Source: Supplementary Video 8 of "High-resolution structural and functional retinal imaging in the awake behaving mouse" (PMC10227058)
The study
The authors build a head-fixed setup in which an unanaesthetised mouse can walk on a wheel while its retina is imaged with adaptive optics scanning light ophthalmoscopy (AOSLO), and compare the awake and anaesthetised eye.

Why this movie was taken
It shows how eye motion is measured in an awake mouse (C57BL/6J background, pupil dilated). Imaging is label-free near-infrared AOSLO, greyscale, with no fluorescent marker. Top left, "Cartesian scanned": an ordinary two-dimensional view of a major retinal blood vessel; an orange double arrow marks where the one-dimensional scan is placed. Top right, "Line-scanned": the beam repeats that line at 15 kHz and the lines are stacked side by side, so vertical is position and horizontal is time. Sideways eye motion shears the vessel's profile. Below: the motion trace extracted from that shear (axis -30 to 30 µm), then its Fourier transform (FT; power in arbitrary units, 0 to 500 Hz), with the authors' annotations. Panels appear progressively. The printed clock reads 0.50 s at the end; there is no scale bar in the frames shown.

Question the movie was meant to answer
Does the retina of an awake, head-fixed mouse move on a micron scale, and if so, with what size and frequencies?

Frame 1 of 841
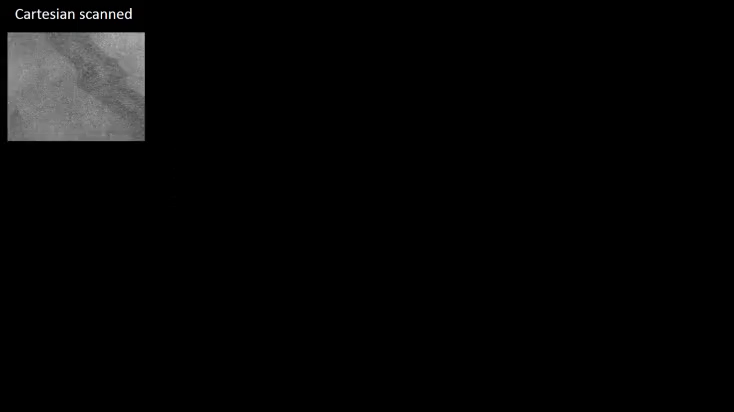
The retina of an awake mouse rides on an eye that is never completely still, and one of its major blood vessels serves here as the landmark for that motion. The vessel is embedded in the inner retina, so it should move with the tissue when the globe rotates. Extraocular muscles set eye position under continuous brainstem drive; in an awake animal they can produce saccades, slow drift and, as known from other mammals, a fine tremor. Heartbeat, breathing and body movement can add their own displacements, even with the head fixed. In mice, one degree of eye rotation shifts the retina by roughly 30 µm, so micron-scale motion means rotations of only hundredths of a degree.

At this point the vessel crosses the tissue obliquely as a dark band with a grainy interior, probably from the packed red cells scattering and absorbing near-infrared light. Its walls are not straight: both bend partway along. Because a two-dimensional scan builds up line by line, eye movement during the scan could produce that kink, but a real curve in the vessel would look similar, and one frame cannot separate them. No motion has been measured yet; the fast line scan will test whether the retina moves, how far and how often.

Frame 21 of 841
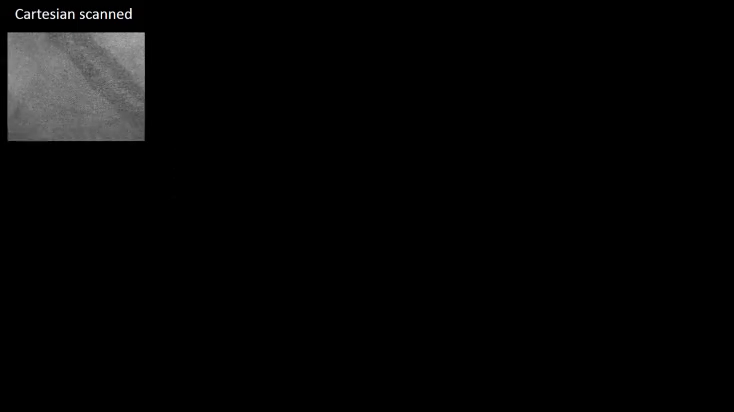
The retina is moving as a unit while each image is being drawn, so the bend left open earlier is mostly eye motion rather than anatomy. The bend sits at different points along the vessel from one image to the next, is almost gone at times, returns, and in the current frame has given way to a nearly straight vessel. A fixed curve in the wall could not do this. Both walls are displaced in the same direction, which argues against dilation or a pulse in the vessel itself, since those would push the walls apart. The whole vessel also shifts by part of its own width between images.

Because a bend fills only part of an image, each displacement is probably over within the tens of milliseconds such a scan typically takes. Brief extraocular muscle activity could produce this, as could heartbeat, breathing or body movement passed to the globe. These images are too slow to separate those sources or give a frequency.

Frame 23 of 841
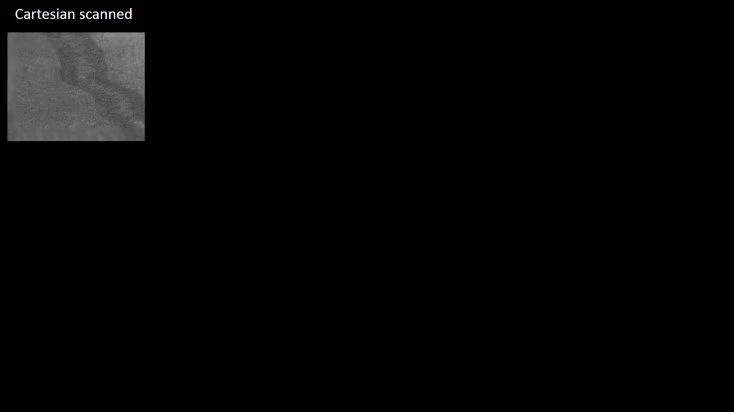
The retina swings one way and then back while a single image is drawn, which looks more like a quick shake of the globe than a steady drift. The vessel was nearly straight in the previous image. Now its upper stretch runs too steeply, then it jogs sharply sideways before resuming its oblique course. Against the earlier straight course, the steep part means the tissue was sliding one way and the jog means it reversed, faster. Both walls turn at nearly the same scan line, so they moved at the same instant, which strengthens the case for rigid eye motion.

The excursion is a good fraction of the vessel's width, and the whole field dims by about 15% at the same moment, so less light is returning through the pupil. A partial blink or a shift of the pupil in the beam could do that, but this is a guess. A saccade or slow drift would normally carry the retina one way. Breathing, at a few cycles per second, and the heartbeat's basic rhythm, near ten, are probably too slow to complete this swing in one image. Tremor-like muscle activity or a brief mechanical jolt would fit, but one reversal does not establish a rhythm.

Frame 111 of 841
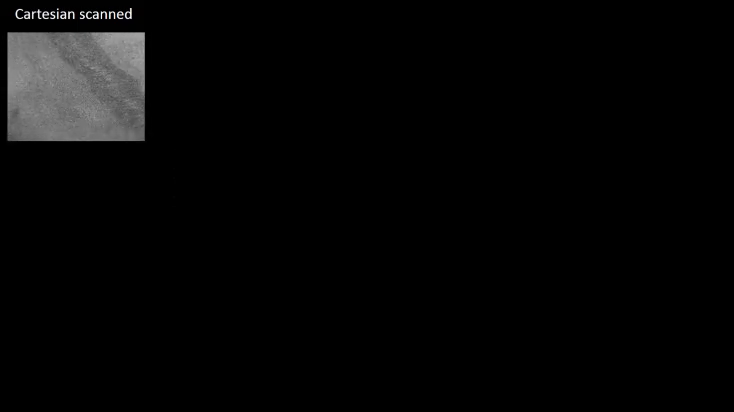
The eye first stays displaced and then settles: after the shake the retina is carried to one side by roughly half the vessel's width, stays there for several images and slides back as the field brightens. The displacement is largest when the field is dimmest, and both recover together, so a slower event accompanied the quick shake. A partial blink, or a body movement that shifts the eye and the pupil in the beam, could explain both, but that is a guess. The vessel then keeps its oblique course up to now, so gaze was not permanently shifted as a saccade would do.

The quieter phase is not still. Single images still show both walls bending together, now by less than in the large jog, and the bend changes place from one image to the next. The vessel's mean position also wanders slowly by a quarter to a third of its width, which could be drift. The large episode was therefore intermittent, while small, fast motion probably continues beneath it. Two-dimensional images cannot give its frequency.

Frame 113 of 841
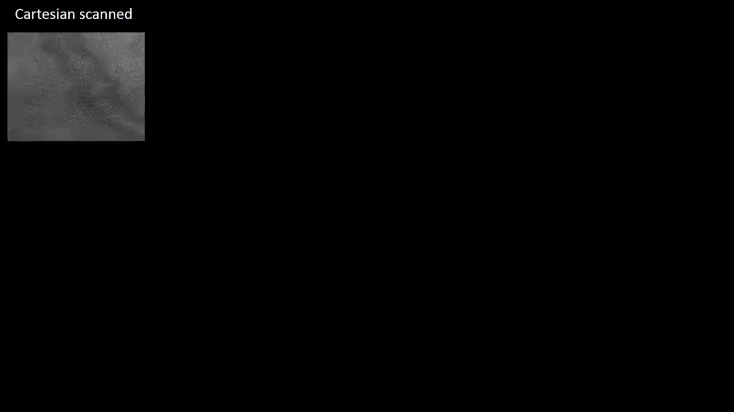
The eye's quiet phase ends abruptly: the retina shifts again between neighbouring images, and the vessel lies displaced by about 40% of its width. Its course is uneven again, steeper along the middle and then swinging sideways lower down, so the globe probably also moved during the scan. The vessel looks broader partway along, but its walls are too faint to call this dilation, which would not move the whole vessel sideways.

The field dims by nearly 30% as the retina shifts, and the shift is toward the same side as in the earlier episode. That repeat of direction and dimming makes a shared cause more likely: a partial blink, perhaps with the retractor bulbi muscle pulling the globe back, or a body movement that shifts the pupil in the beam. Neither lid nor body is visible, so this remains a guess. The images differ in detail from those of the first episode, so this is a second event, but two events do not establish a rhythm.

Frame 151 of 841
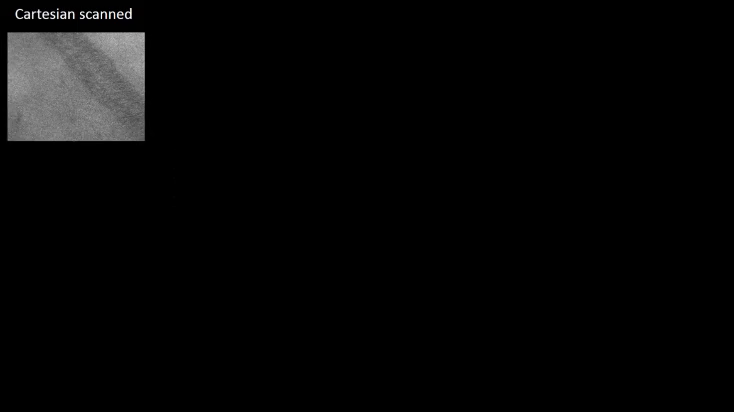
The eye goes further before it recovers: in the first few images the retina is carried until the vessel lies about three quarters of its width from its earlier place. It then slides back gradually while the field brightens, and ends nearly straight and close to where it began. Displacement and dimming fade together, as in the first episode, which supports one slow event behind both. A partial blink followed by return of the lid and globe would fit, as would a body movement that passes; the movie shows neither. Elastic pull of the orbital tissues and steady extraocular muscle tone probably bring the eye back.

Quick shakes are a separate matter. After the field is bright again, the vessel still bends sharply in single images and straightens in the next, so these shakes do not need the dimming event. Body movement or muscle activity remain candidates for them.

The bent stretch also looks wider, but eye motion along the slow scan direction can stretch the vessel's image, and the width is back to normal by now, so this is not good evidence of dilation.

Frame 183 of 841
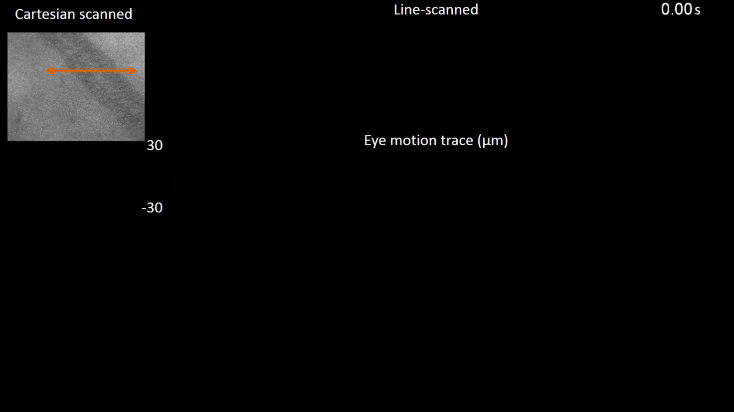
The retina shows no new motion here: the vessel has the same position and grain as before and the clock reads 0.00 s, so this is probably a held image and not evidence that the eye has become still.

What changes is the test. The scan line is placed across both vessel walls and the tissue on either side. Repeated every 67 µs or so, it can follow tremor-like muscle activity far faster than the two-dimensional images could. If the globe moves, both walls should shift together; if the vessel dilates or pulses, they should separate. Red cells passing through would change only the grain between the walls.

Because the vessel crosses the line obliquely, movement in either direction across its axis will register, while sliding along its length will be nearly invisible. The trace axis of 30 µm each way corresponds to about one degree of rotation, but no trace has been drawn yet.

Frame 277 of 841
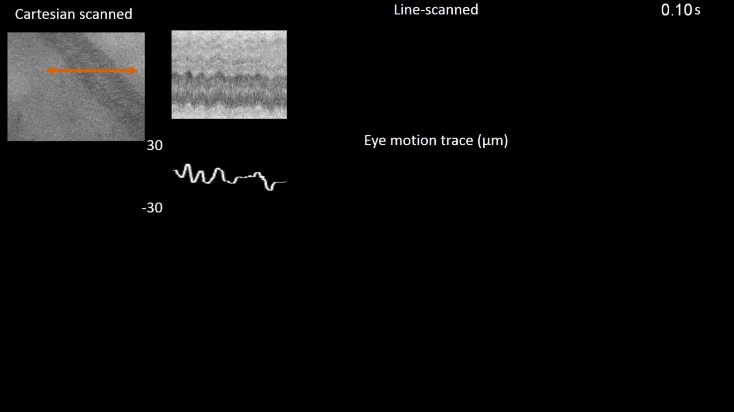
The retina oscillates as a sheet, so the globe itself is shaking. Both vessel walls and the faint tissue bands beside them rise and fall together, whereas dilation would drive the walls apart. Streaks between the walls change much faster, as expected from red cells crossing the line.

In roughly the first 50 ms the trace makes three swings of about 9-16 µm peak to peak, at most about half a degree if it is pure rotation, with crests 12-16 ms apart (about 60-80 Hz). It then nearly flattens for about 15 ms, rises slightly, and drops about 17 µm in some 10 ms before a partial return. The whole record spans about one heartbeat of an awake mouse, so the basic cardiac rhythm is too slow to make these swings.

Their speed resembles human ocular tremor, but human tremor is far smaller, with reports of 11-60 arcseconds [PMC6750810]. Bursts of extraocular muscle activity are plausible; head or body vibration is not excluded. Swings this brief fit inside one ordinary scan and could explain the earlier bends.

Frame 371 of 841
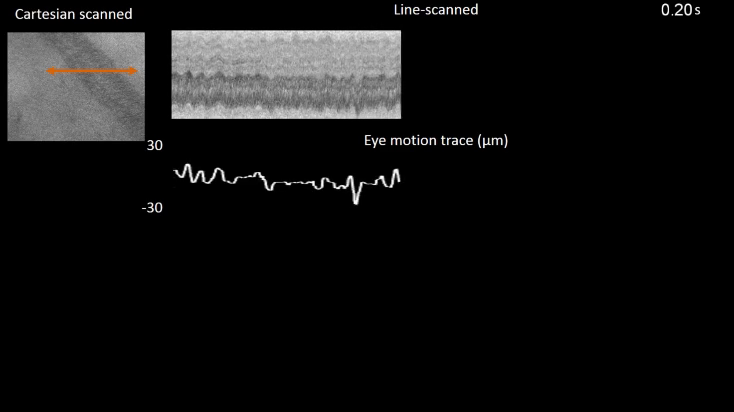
The globe alternates between near-stillness and bursts of shaking. The retina first holds still for about 35 ms, its trace flat near -6 µm and both vessel walls level, then motion returns as small swings. At about 0.16 s it makes its largest excursion so far: some 21 µm, about 0.6 degree if pure rotation, in about 5 ms, with the return nearly as fast. One wall and the vessel's interior deflect together while the other wall reaches the end of the scanned line, so this looks like rigid motion and not a vascular pulse. After some 15 ms of near-quiet the retina ripples, then makes a rapid swing of about 15 µm the opposite way, which is just turning back.

Such irregular spacing weakens my reading of a steady oscillation; that rhythm described only the opening burst. A saccade would leave gaze displaced, whereas here the retina snaps back to near its baseline. Mouse extraocular muscles are among the fastest skeletal muscles, so very brief twitches are possible, but a return this quick also suits a mechanical jolt. With only about two heartbeats recorded, the pulse could still influence when bursts occur.

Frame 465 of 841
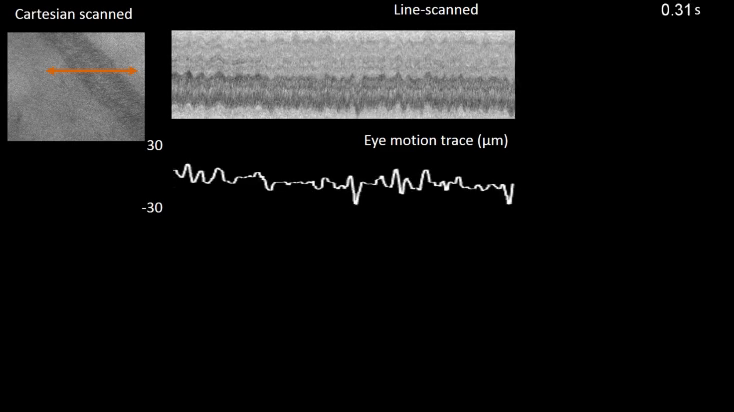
The eye shakes in another burst that dies down, then jerks sharply again. The retina swings about 18 µm peak to peak near 0.20 s, about 18 µm again, then about 10 µm, with the main crests roughly 28-30 ms apart and a smaller one between the first two, before fading to ripples of a few microns. The two equal swings are not the steady decline expected of a globe ringing passively after one jolt, and the flat pauses between crests argue against it too. A waning extraocular muscle burst or a few separate pushes would fit better.

Near 0.30 s the retina dips to about -23 µm, as deep as at 0.16 s, and is already rebounding. The repeated direction hints at a shared push or muscle pull. The roughly 0.14 s gap is longer than a typical awake mouse heartbeat and within the range of fast breathing, but two dips cannot establish a rhythm.

Between swings the resting position slips a few microns, perhaps slow drift. The vessel's near wall and interior keep moving together, so rigid eye motion remains the best reading.

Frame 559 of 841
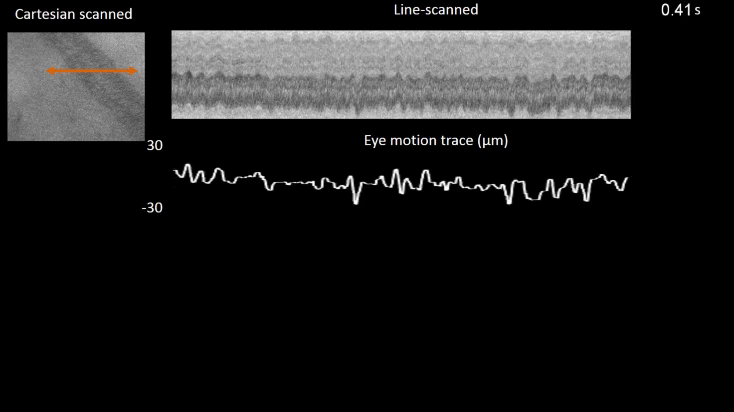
The globe is driven repeatedly through this interval: the jerk at 0.30 s turns out to open a burst, not stand alone. After rebounding to about -4 µm, the retina is carried back to about -22 µm and held there for roughly 10 ms, then returns in steps. It dips sharply again to about -20 µm near 0.35 s, only to about -14 µm next, and to about -22 µm near 0.37 s. The troughs fall irregularly, about 10-25 ms apart, far too close together for breath-by-breath or beat-by-beat displacement, although either could still time whole bursts.

The dips do not shrink steadily, and passive ringing would not hold the eye off-centre. Both features favour renewed force, probably brief extraocular muscle contractions or repeated pushes from body movement; the movie cannot separate these. During the hold one wall stays low with the vessel's interior, while the other lies at the end of the scanned line, so a width change is not fully testable there. The retina then rises to about +2 µm, above its position before the burst, so the earlier slip is not steady one-way drift, and dips to about -13 µm once more before the interval ends.

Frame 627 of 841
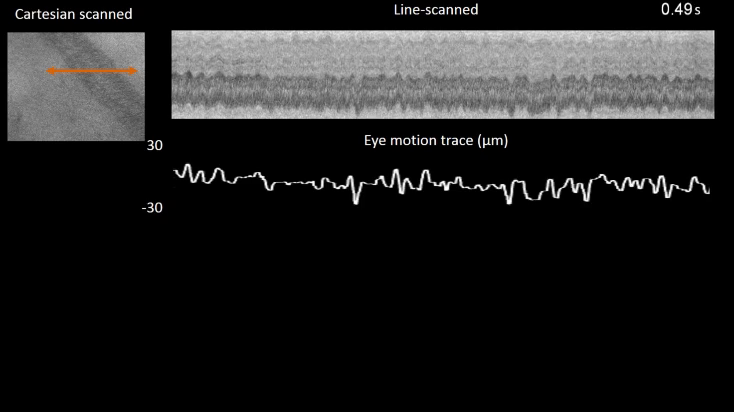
The globe goes on shaking, at first with smaller and faster swings. After the earlier burst, the retina makes swings of roughly 4-9 µm with crests about 8-13 ms apart, or 75-125 Hz, and the swings then grow to 12-13 µm. At about 0.45 s it jerks some 18 µm in around 6 ms to near -19 µm, and rebounds only partly. It then slides slowly for over 10 ms, swings up to near zero and falls again. The vessel's profile follows these moves as a unit, so the motion still looks rigid.

Swings that grow cannot be passive ringing after one push, so force is being added. The fast ripple is too brief for single heartbeats or breaths; tremor-like extraocular muscle activity or mechanical vibration could produce it. The new jerk comes about 0.14-0.15 s after the 0.30 s dip, close to the earlier gap, but deep dips near 0.35 and 0.37 s fall between them, and the opening burst has no matching dip. A mixture of slow and fast drives now seems likelier than one rhythm.

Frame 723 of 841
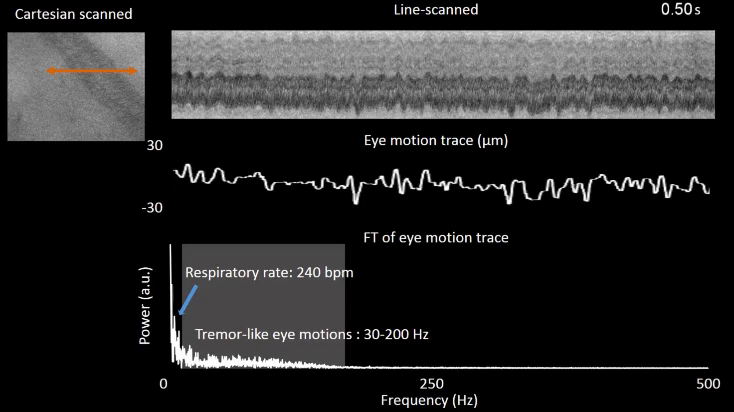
The awake eye combines slow displacements with a broad, fast tremor, and the frequency analysis now separates them. The recording has ended at 0.50 s, so no new motion is seen. Power is greatest near zero, where slow drift and any fixed offset collect, and a small peak near 4 Hz is what the authors assign to breathing at 240 breaths per minute, which probably nudges the globe through the head and orbit. Another peak near 8 Hz could be its harmonic. Half a second resolves only 2 Hz steps, yet the plotted spectrum has finer detail than that, so it almost certainly comes from a longer recording than the one shown.

Above these peaks, power forms a low plateau that fades by roughly 150-170 Hz, with no dominant peak. That favours irregular, tremor-like motion, perhaps from extraocular muscle activity, over one steady oscillator or a simple resonance. The authors label this band 30-200 Hz, though their shading spans about 10-165 Hz. In the half-second trace itself, most of the fast shaking lies between 30 and 100 Hz, in keeping with crests spaced by about 10-30 ms.

Breathing at 4 Hz repeats every 0.25 s, so the gaps of about 0.14 s between jerks do not follow single breaths.

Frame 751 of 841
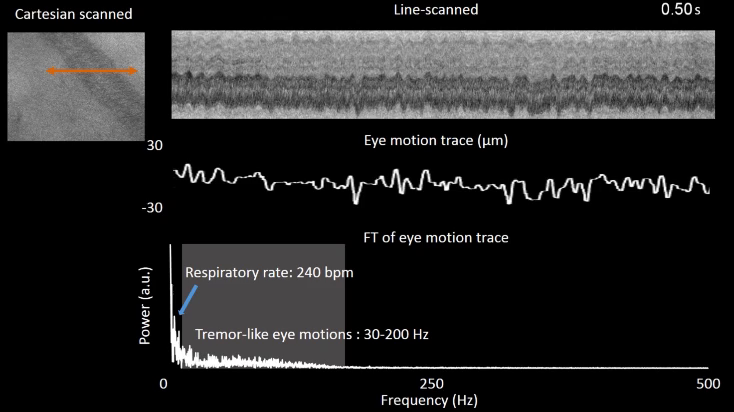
The system shows nothing new: recording stopped at 0.50 s, and the vessel profile, motion trace and spectrum are all held unchanged, so this stillness says nothing about the eye. The finished record still answers the question: the awake, head-fixed retina moves together with its vessel, with single swings of a few to about 21 µm within a total range of about 34 µm, mixing slow displacement with irregular shaking up to roughly 150-170 Hz.

The half-second shown holds only two breaths at 4 Hz and its trace has no clear 4 Hz rhythm, so the breathing assignment rests on the longer recording that the spectrum seems to come from. The smaller peak near 8 Hz could be a harmonic of breathing or a heartbeat of about 480 per minute, slow but plausible for an awake mouse. Without a pulse or breathing monitor, the movie cannot decide. It also leaves the source of the faster shaking open, but the same study's anaesthesia movie helps: soon after ketamine-xylazine the line-scanned vessel becomes almost flat. Instrument vibration or the heartbeat alone should have persisted, so awake muscle activity or body movement is the likelier source.

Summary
The inner retina and its vessels ride on a globe held by extraocular muscles and orbital tissue, so forces on the globe carry the whole retina sideways. In the early two-dimensional images (before the printed clock starts), the vessel bends and straightens from image to image. Twice the retina is also carried to the same side, by about half and then three quarters of the vessel's width, and returns gradually while the dimmed field brightens. In the line scan, walls, vessel interior and neighbouring tissue shift together, which indicates rigid eye motion and not dilation. In the deepest dips one wall reaches the end of the line, so width cannot be fully tested there.

The globe oscillates by 9-16 µm for about 50 ms, then quietens. The retina jerks about 21 µm and back near 0.16 s, shakes in a burst of 18, 18 and 10 µm swings from about 0.20 s, and dips to about -23 µm near 0.30 s. That dip opens an irregular series, with one displacement held for about 10 ms, lasting until about 0.40 s. Faster ripples grow into another jerk near 0.45 s before the record ends at 0.50 s. Extraocular muscle bursts or body movement could drive the fast motion.

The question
Yes: the awake, head-fixed retina moves by a few to about 21 µm per swing, over a total range of about 34 µm along the scanned line as read from the trace's axis. The movie answers this clearly for the presence and rough size of motion; frames 277-627 show the wall displacements and trace. It answers partly for frequency. Frames 723 and 751 show the highest peaks below about 10 Hz, including a small one near 4 Hz that the authors assign to breathing, and a broad, low plateau fading by 150-170 Hz. The spectrum is finer than the 2 Hz steps that half a second allows, so it almost certainly comes from a longer recording; the trace shown has no clear 4 Hz rhythm. Motion along the vessel is nearly invisible. The movie does not identify the sources or compare anaesthesia. In the study's anaesthesia movie (Supplementary Video 10) the profile becomes almost flat within 15 minutes of ketamine-xylazine, which argues against instrument vibration or heartbeat as the main source.

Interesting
First, the deepest jerks (about 0.16, 0.30, 0.37 and 0.45 s) all go the same way and mostly rebound. One muscle, or a directional push, may act repeatedly. The shared direction is clear, the cause is not. Extraocular electromyography, including retractor bulbi, or local neuromuscular block would test this.

Second, shaking comes in bursts between near-still periods, which the averaged spectrum hides, and the two slow displacements coincide with dimming. Breathing, movement, blinking or arousal might gate these events. I am confident of the intermittency and the dimming but not of any gating. Longer records with an eyelid camera, breathing, electrocardiogram, wheel speed and a head-mounted accelerometer, analysed over time, could show what triggers them.

Third, the vessel's core looks paler than the bands along its walls, with fast streaks inside. In earlier 15 kHz line scans of mouse vessels, such streaks were single blood cells [PMC6516827]. The pale core could reflect how red cells align or pack in flow, or merely a central light reflex. I am fairly sure of the pattern and unsure of the cause. Measuring streak slope for velocity and comparing profiles while flow is altered would help separate these.

